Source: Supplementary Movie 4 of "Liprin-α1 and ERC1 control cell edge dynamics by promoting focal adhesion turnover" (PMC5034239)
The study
The authors use truncated forms of liprin-α1 and protein silencing in cultured cells to study cell motility and focal adhesions at the front of cells migrating on fibronectin.

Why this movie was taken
It is one of four matching movies of human MDA-231 breast cancer cells expressing mCherry-Zyxin, a focal adhesion marker, together with GFP alone (Movie 1), GFP-Liprin-α1 full length (Movie 2), GFP-Liprin-N (Movie 3) or GFP-Liprin-ΔN (Movie 4, this one). Liprin-ΔN lacks the first 334 residues, part of an amino-terminal region linked to liprin self-association. Endogenous liprin-α1 is still present. Single panel: red is taken to be mCherry-Zyxin and green GFP-Liprin-ΔN (the colours are not stated in the legend). Confocal, 63x objective, 48 h after transfection. The legend states 60 min at one frame per min, but this file has only 15 frames, so the interval between frames here is uncertain. No clock is printed. Scale bar 10 µm.

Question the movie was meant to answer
How do zyxin-labelled focal adhesions behave over time in cells expressing this truncated liprin-α1?

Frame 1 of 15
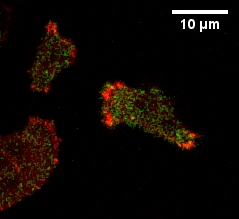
These breast cancer cells grip fibronectin through integrins, whose cytoplasmic tails connect to actin via adaptor proteins. Zyxin joins these adhesions as they mature under actomyosin pull, so bright mCherry-Zyxin marks load-bearing contacts better than the youngest ones. To migrate, a cell must build adhesions behind an advancing edge and dismantle them there and at the rear. In other work, liprin-α1 and its partner ERC1 form platforms near the edge of migrating breast cancer cells and promote protrusion and adhesion dynamics (PMC9519923). Liprin-ΔN lacks part of the amino-terminal coiled-coil region, which liprins need to dimerize (PMC12668518), so the movie asks how adhesions behave when this form is present alongside endogenous liprin-α1.

At the start the cells are attached, with zyxin concentrated at their margins. The central cell, roughly 20 µm long, anchors both ends: large clusters sit at the corners of its broad end and others at its narrow tip. The broad end is probably the front, but one frame cannot show direction. The smaller neighbour holds on at a narrow projection, a side lobe and its base, while the larger cell has small adhesions along its rim and a few farther in. Liprin-ΔN is spread as grainy signal through the cell bodies. It is denser in the central cell's two ends than in its middle, but diffuse mCherry-Zyxin is too, so this probably reflects cytoplasm distribution rather than recruitment to an edge.

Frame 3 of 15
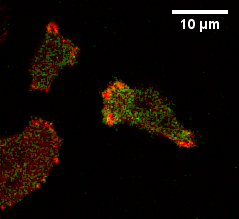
The cells keep most of their grip while remodelling locally, with adhesions outlasting small movements of the edge. The smaller neighbour pushes its side lobe outward by roughly half a micrometre. Zyxin patches that lay at the lobe's rim now sit just behind it, and weaker zyxin marks the new margin. This fits actin-driven protrusion beyond contacts that stay fixed to fibronectin, while the cell's narrow projection and base remain anchored.

In the central cell, the corner clusters of the broad end barely move, so that end has gained little ground. At its narrow tip, zyxin in one of the two clusters draws in by about half a micrometre and a fine extension beyond it is lost, while the other cluster stays put. Probably actomyosin tension is pulling on adhesions that slide or remodel rather than release, but a half-tip shift this small does not establish a retracting rear.

The larger cell retains its rim adhesions, but the zyxin patches beneath its interior dim, one of them losing much of its contrast. These contacts are probably disassembling, though a change of focus could contribute. Liprin-ΔN remains dispersed, with no clear build-up at the advancing lobe.

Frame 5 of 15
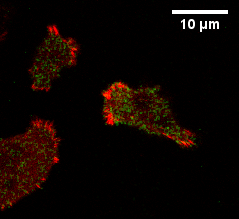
The cells keep their main rim adhesions while tension probably reshapes some of them and other contacts are dismantled. In the smaller neighbour, the narrow projection holds its reach at first, then shortens by roughly 0.6 µm, and its hooked zyxin cluster becomes two short streaks aligned with the projection. Zyxin stays at the tip as it draws in, which fits adhesions sliding or being rebuilt under actomyosin pull rather than simply letting go. On the side lobe, the upper shoulder fills out while the zyxin patches behind the edge persist, so this cell extends one margin as it withdraws another.

The central cell's broad end stays anchored at both corners, while its edge between them bulges briefly by a few tenths of a micrometre and falls back. Its narrow tip resolves into finer, roughly parallel zyxin streaks and loses some zyxin but retracts little further, which weakens the case for steady rear withdrawal.

In the larger cell the interior zyxin patches fade almost completely, and the zyxin-poor upper margin draws in by about half a micrometre while the rim adhesions hold.

Liprin-ΔN signal drops by about a third in all three cells in one step, while mCherry does not. A simultaneous step points to detection rather than bleaching or loss from adhesions.

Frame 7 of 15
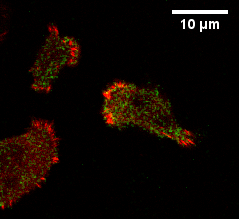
The smaller cell turns its side lobe into a smooth, rounded protrusion, and its earlier grips stay fixed as the margin fills out around them. The zyxin patches persist almost in place as a row of short adhesions up to about 1 µm behind the edge, with only faint zyxin at the rim. This fits lamellipodial actin growth outpacing the maturation of new contacts, although the net advance is only a few tenths of a micrometre. Liprin-ΔN grains now fill the lobe around these adhesions, but no more strongly than elsewhere. The narrow projection keeps its reach but thins, and its zyxin dims, probably as its load falls.

The central cell's broad end bulges slightly between its two corner clusters, which remain locked. Late in the interval it also pushes a small protrusion, about 1 µm deep, from the flank just behind one corner. Little zyxin marks this new membrane, so here too protrusion runs ahead of mature adhesion. In its narrow end, the zyxin streak along one side loses its middle, separating a proximal segment from the tip adhesions. Local disassembly is likely there, yet the tip stays anchored.

The larger cell's rim adhesions show no clear turnover.

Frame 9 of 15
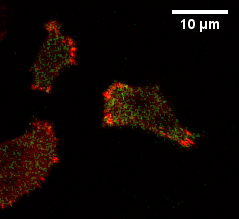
The smaller cell shifts its protrusive activity from the side lobe to the narrow projection. The lobe's upper and middle margin withdraws by roughly half a micrometre until it lies against the row of zyxin adhesions, which stay nearly in place, while its lower shoulder still holds. The unsupported lamellipodium has probably collapsed back to its anchors as actin growth slowed relative to retrograde flow and contraction. Late in the interval, the projection's tip extends by about 0.6 µm and spreads into a small fan, with diffuse zyxin and a thin streak running back into its neck. Its earlier thinning and dimming therefore did not lead to withdrawal, as the last note's falling-load idea might have suggested.

The central cell's broad end loses its slight bulge: its edge straightens between the persistent corner clusters, as expected when tension spans two fixed anchors. The small flank protrusion behind one corner briefly acquires a few zyxin spots, then partly falls back and flattens, so those contacts did not secure its full reach. The narrow tip remains attached, with the separate side streak still present.

The larger cell holds its main rim adhesions as its zyxin-poor upper margin continues to draw in by a few tenths of a micrometre. Liprin-ΔN remains dispersed, with some grains in the new fan but no clear enrichment.

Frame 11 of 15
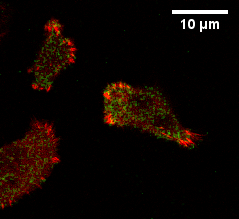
The smaller cell begins to consolidate its new grip. The fan on its narrow projection persists, gaining perhaps 0.4 µm, and its diffuse zyxin condenses into brighter clusters along the side and neck. This fits young contacts recruiting zyxin as actomyosin loads them, whereas the lobe's earlier advance left only faint zyxin at its rim. The lobe's lower shoulder now falls back by about 0.6 µm to its persistent adhesion row, and a separate zyxin spot appears just beyond the flank near the base, so the cell is reshaping more than travelling.

The central cell remains anchored at both corners. The edge between them pushes out by about half a micrometre and falls back within the interval, and zyxin along the rounded shoulder resolves into short, separate adhesions. At its narrow end, fine zyxin-bearing spikes become clear up to roughly 2 µm beyond the main adhesions, where only faint signal lay before, and zyxin brightens in the clusters behind them. The spikes could be actin bundles or nascent contacts in a thin protrusion; retraction fibres are less likely because the main adhesions have not withdrawn. This end is strengthening its grip, which further weakens the reading of it as a retracting rear.

The larger cell's zyxin-poor upper margin draws in by roughly another 0.5 µm, while its rim adhesions stay attached. Liprin-ΔN shows no clear change.

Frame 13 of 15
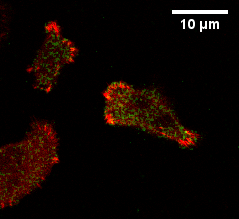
The smaller cell redistributes its grip, weakening one basal contact while others hold or strengthen. Zyxin at one corner of its base falls by more than half while the opposite corner holds. The contact at the nearby flank brightens by about half, and the margin around it draws in, leaving it as a distinct projecting anchor. Selective disassembly probably shifts load to the remaining anchors, though a slight focus change could contribute. The fan on the projection narrows and draws back about 0.5 µm as its zyxin becomes more compact, consistent with contraction against contacts that hold. Meanwhile the side lobe pushes a small, weakly zyxin-positive point beyond its persistent adhesion row, so protrusion there has resumed.

In the central cell, the edge between the two corner clusters bows slightly inward, as expected under tension between fixed anchors. At its narrow end the fine spikes first merge into a small zyxin-bearing protrusion and then shorten, but bright zyxin in the cluster behind them now reaches about half a micrometre farther out. The spikes were transient, yet part of the ground they covered gained stronger adhesion.

The larger cell's upper margin draws in by a further few tenths of a micrometre, and zyxin at the neighbouring corner is weaker than before, while other rim contacts persist. Liprin-ΔN stays dispersed.

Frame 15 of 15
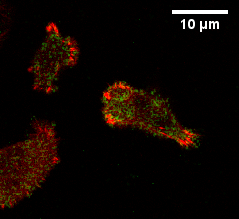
The cells resume protrusion in front of old adhesions, repeating the cycle seen earlier without clear net migration. The smaller cell's side lobe rounds out, extending roughly half a micrometre at both shoulders, while its zyxin row stays nearly fixed and the new rim remains weakly labelled. Its projection's zyxin resolves into two compact streaks, probably aligned by actomyosin tension. Zyxin at the basal corner that had faded recovers only partly, to about two-thirds of its earlier level, so that contact is weakened rather than lost; changing focus could contribute.

In the central cell, the edge between the corner clusters reverses its inward bow and moves out by about 0.3 µm, leaving the clusters slightly behind the margin. At the narrow end, a fine spike extends and then shortens while the main streaks stay bright.

The larger cell's upper margin has now withdrawn about 2 µm since the start, gradually, and zyxin at the neighbouring corner and along part of the lower rim has weakened, though the strongest rim contact persists.

Overall, many zyxin adhesions outlast several edge movements, with Liprin-ΔN still dispersed. Attributing that stability to the truncation requires the matching movies.

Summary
These cells hold fibronectin through integrin adhesions that recruit zyxin under actomyosin load, while actin growth and contraction move the edge. The interval is uncertain: 15 frames span about 14 min at one frame per min, or about an hour if evenly sampled from the full hour.

The cells reshaped without clear net migration. The smaller cell's side lobe expanded by frame 7, fell back to its zyxin row by frames 9–11, and rounded out again by frame 15. Its projection shortened by frame 5, fanned out at frames 9–11, then compacted into zyxin streaks. The central cell kept both corner clusters throughout while the edge between them repeatedly moved out and back by about half a micrometre (out at frames 4, 6–7, 10 and 15), and a flank protrusion about 1 µm deep appeared at frames 7–8 and partly fell back. Its narrow end sent out spikes at frames 10–12 and gained zyxin from then on.

The larger cell's zyxin-poor upper margin withdrew gradually by roughly 2 µm. Liprin-ΔN stayed dispersed; its drop at frame 4 was a step in all three cells, so probably detection rather than biology.

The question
Many zyxin-labelled adhesions persist almost in place, notably the central cell's corner clusters and the smaller cell's lobe row (frames 1, 5, 9, 11 and 15). Others remodel: clusters in the projection change between streaks and a fan (5, 9, 11, 15), zyxin patches inside the larger cell are lost between frames 1 and 5, and its corner and part of its lower rim weaken late, though focus could contribute. Adhesions therefore mix long persistence with local turnover.

The matching movies give a first comparison. Over eight frames, the brightest zyxin pixels overlap by about 0.3–0.5 in these three cells, against about 0.1–0.2 in one cell each with GFP, full-length liprin-α1 or Liprin-N. This suggests longer-lived adhesions with Liprin-ΔN, but the cells are few and smaller here, and the comparison assumes equal frame intervals. It cannot show that Liprin-ΔN is the cause.

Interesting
1. Full-length liprin-α1 forms a band just behind the adhesions at the broad edge in Movie 2, about twofold enriched over diffuse mCherry, whereas Liprin-ΔN follows the diffuse mCherry at both ends of the central cell. The missing region may be needed to assemble the edge platform. I am fairly sure of the contrast between these cells, unsure how general it is. Imaging ERC1 with each form would test whether the endogenous platform is disrupted.

2. The smaller cell's lobe repeatedly advances beyond, then returns toward, the same zyxin row. Older contacts may limit retraction while new ones fail to mature. I am confident of the movement and unsure of the cause. Faster imaging of paxillin with zyxin and actin would show whether young contacts form and die unseen.

3. The central cell's narrow end sends out spikes and then holds more zyxin, with its bright front about half a micrometre farther out around frames 12–14. It may be a second, competing protrusive end rather than a rear. This is tentative. Longer tracking with actin and a Rac activity sensor, then local Rac activation at either end, would test whether the ends compete.

